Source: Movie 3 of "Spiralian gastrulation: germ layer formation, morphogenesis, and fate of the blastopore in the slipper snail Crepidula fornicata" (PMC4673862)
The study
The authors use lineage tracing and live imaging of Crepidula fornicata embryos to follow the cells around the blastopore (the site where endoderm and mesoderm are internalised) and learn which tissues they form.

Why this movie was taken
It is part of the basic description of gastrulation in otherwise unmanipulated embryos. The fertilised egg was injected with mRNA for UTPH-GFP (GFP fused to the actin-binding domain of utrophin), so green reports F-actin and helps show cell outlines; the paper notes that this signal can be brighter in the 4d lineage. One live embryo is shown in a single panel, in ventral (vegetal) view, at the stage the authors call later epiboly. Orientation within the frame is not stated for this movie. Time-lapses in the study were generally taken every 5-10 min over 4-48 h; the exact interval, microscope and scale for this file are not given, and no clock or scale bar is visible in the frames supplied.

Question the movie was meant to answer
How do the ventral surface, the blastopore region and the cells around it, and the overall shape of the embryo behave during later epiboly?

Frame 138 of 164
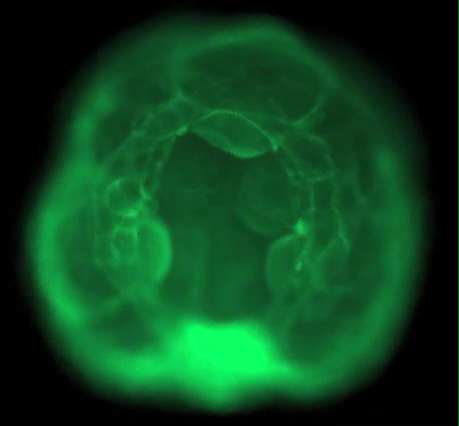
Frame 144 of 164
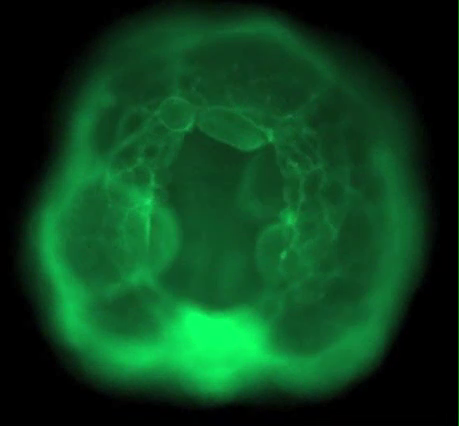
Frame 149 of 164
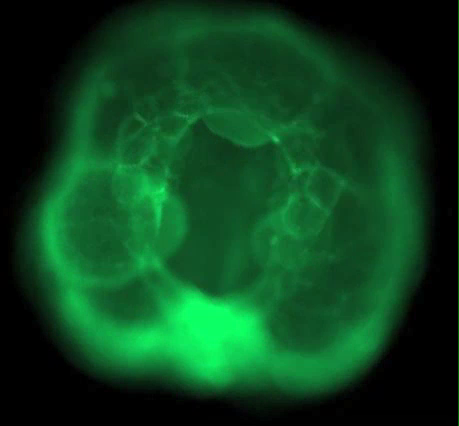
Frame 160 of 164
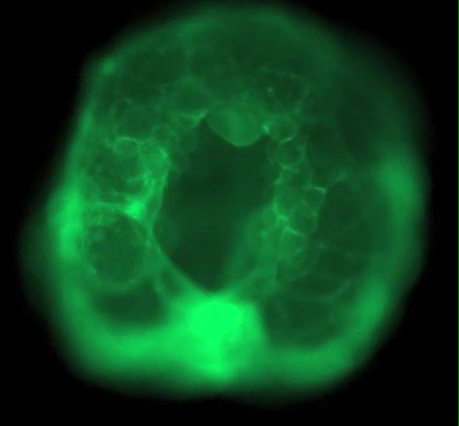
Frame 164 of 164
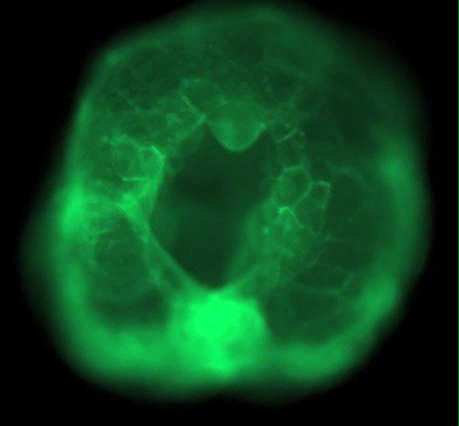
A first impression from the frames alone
Rounding of a very large cell coincides with a bulge of the blastopore wall that collapses when the cell cleaves, leaving a disc under a smooth lip. Seen: the spindle cell bulges over the yolk as the large cell rounds (about 138-150). The bulge shrinks by 154 as the large cell cleaves. At 159-160 two big daughters lie outside a smooth F-actin lip, and a faint disc sits on the yolk side of that lip. Established: cells round and stiffen their cortex in mitosis and can deform their neighbours. Inference: one large division may push the blastopore wall inward, and its release may let the spindle cell slip beneath the sheet. Mitotic mechanics would then help with internalisation, and some of the apparent narrowing would be temporary. Coincidental timing, tilt and refocus remain possible.

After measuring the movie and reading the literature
The bulging gut cell is probably dividing itself
In a slipper snail embryo, a cell that bulges into the closing gut opening and then shrinks back is probably dividing in two, at nearly the same time as a giant cell beside it; that the neighbour pushes it in and then releases it is not shown.

Limits first. Movie 3 has no nuclear label, so whether its bulging cell was in mitosis cannot be tested there, and no movie perturbs a division, so cause cannot be tested at all. The evidence is one event in Movie 3 and one matching event in Movie 7.

What is seen. A spindle-shaped cell on one flank of the blastopore swells over the yolk. Its edge moves 22 px over frames 131-141 and stays out to 153. A much larger cell outside it is clearly round by 142-144, swells outward to 152, and furrows at 155-156. A dim disc is left on the yolk side of a smooth lip. No isolated frame jump accompanies this.

The collapse. Between 152 and 155 the whole edge retreats, the upper part by 14-16 px and the lower by 8 px, and a shallow notch of 2-4 px forms between them. By eye there are two lobes at 154, and the lower one becomes the disc. The retreat comes before the large cell's furrow and before its outer edge falls, so that cleavage cannot have started it.

The test. In Movie 7, with labelled nuclei, the matching flank cell passes from a round nucleus (200) to a plate (204-214), anaphase (216-217) and two lobes (219-221), leaving discs inside the lip. Its giant neighbour furrows at 221-223. The cell on the other flank also divides, with a plate at about 220-228. Own mitosis, the first reader's refuting condition, is thus met in 2 of 2 flanks of that embryo. For Movie 3 it is inferred, at about 80%.

Against this reading. Movie 7's cell was already domed in interphase. In Movie 6, 0 of 2 flank cells show a plate in the frames viewed, though they round out. The Movie 3 notch is small, the lower bulge retreats too, and the upper bulge grows while the large cell swells. A partial push by the neighbour is not excluded.

The paper. It reports that internal macromeres and fourth-quartet micromeres divide from about 99 hpf and make embryos irregular, citing Fig. 2g. Fig. 2g and S2 skip the event; Fig. 9 and S9 crop Movie 7 for another purpose. The nearest outside result opened is mitotic escape from confinement in cultured cells (PMC4696517).

Verdict. The sighting is real in outline, the mechanical story is not supported, and the divisions are of a kind the paper reports. What remains is a paired, small-cell-first timing in 2 of 2 events, with cell identities inferred from position.

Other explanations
1. The large cell's rounding pushes the wall in and its cleavage releases it. For: near-coincident timing in 2 of 2 events; the upper bulge and the large cell's outer edge grow together over 142-152; in Movie 6 a left flank cell rounds in interphase at about 90-96 while the embryo deforms nearby. Against: bulge growth starts (131-134) before the round outline is clear; the retreat comes before the furrow and before the outer edge falls; in Movie 7 the flank cell is itself mitotic; the lip hardly moves. As main cause about 8%; as a partial contribution to the bulge about 25%. Not excluded by any test.
2. Interphase shape change only. For: Movie 6 (both flanks), and Movie 7 before condensation. Against: no notch or residual disc there. About 7% as the whole story; probably part of the early bulge.
3. Tilt or refocus. For: widefield images, slow contour shifts, and the whole edge retreating. Against: no frame-difference jump at 153-155 and a nearly still lip. About 3%.
4. The disc is an unrelated vegetal cell. Against: continuity with the lower lobe in frames 153-160. About 2%.

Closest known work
Nearest, opened: PMC4673862 (source). Same: divisions of internal macromeres and fourth-quartet micromeres change embryo shape at this stage, citing this panel. Left as new: only the detail that a flank micromere and its giant neighbour cleave within a few frames, in two embryos.
PMC4696517 (opened, passages only): confined mitotic MDCK cells round against or escape confinement and daughters return. Same: a dividing cell pushes out of its layer. Differs: cultured epithelium.
PMC3724503 (opened, passages only): Crepidula 4d lineage; the passages read do not describe later division of 4a-4c.
PMC5505699 and PMC5603038: abstracts only, not opened; distant.

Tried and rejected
- Corrected from my first report: I had said the lower half of the bulge stayed still and that there was no outward step on the large cell's side. Checks show the lower half retreats 8 px, and the 210-degree radius rises 10 px and falls again.
- Bulge contour in Movie 7 by the same threshold failed: a bright neighbouring cell fills the rows, giving the window limit. The split there is scored by eye and by chromatin.
- Threshold on the opposite flank of Movie 3 followed other yolk-side cells after about 140; it is not a control.
- The 270-degree sector ran to the sampling limit. Gradient edge after 154 jumps between lip and disc.
- Chromatin tracking in Movie 7 is usable to about 219; frames 201-203 have an exposure change.
- The giant cell's chromosomes were not identified in either embryo; its division is scored from its furrow.
- Movie 6 shifts in the field at 102-108. Movies 4 and 8 start after this stage.

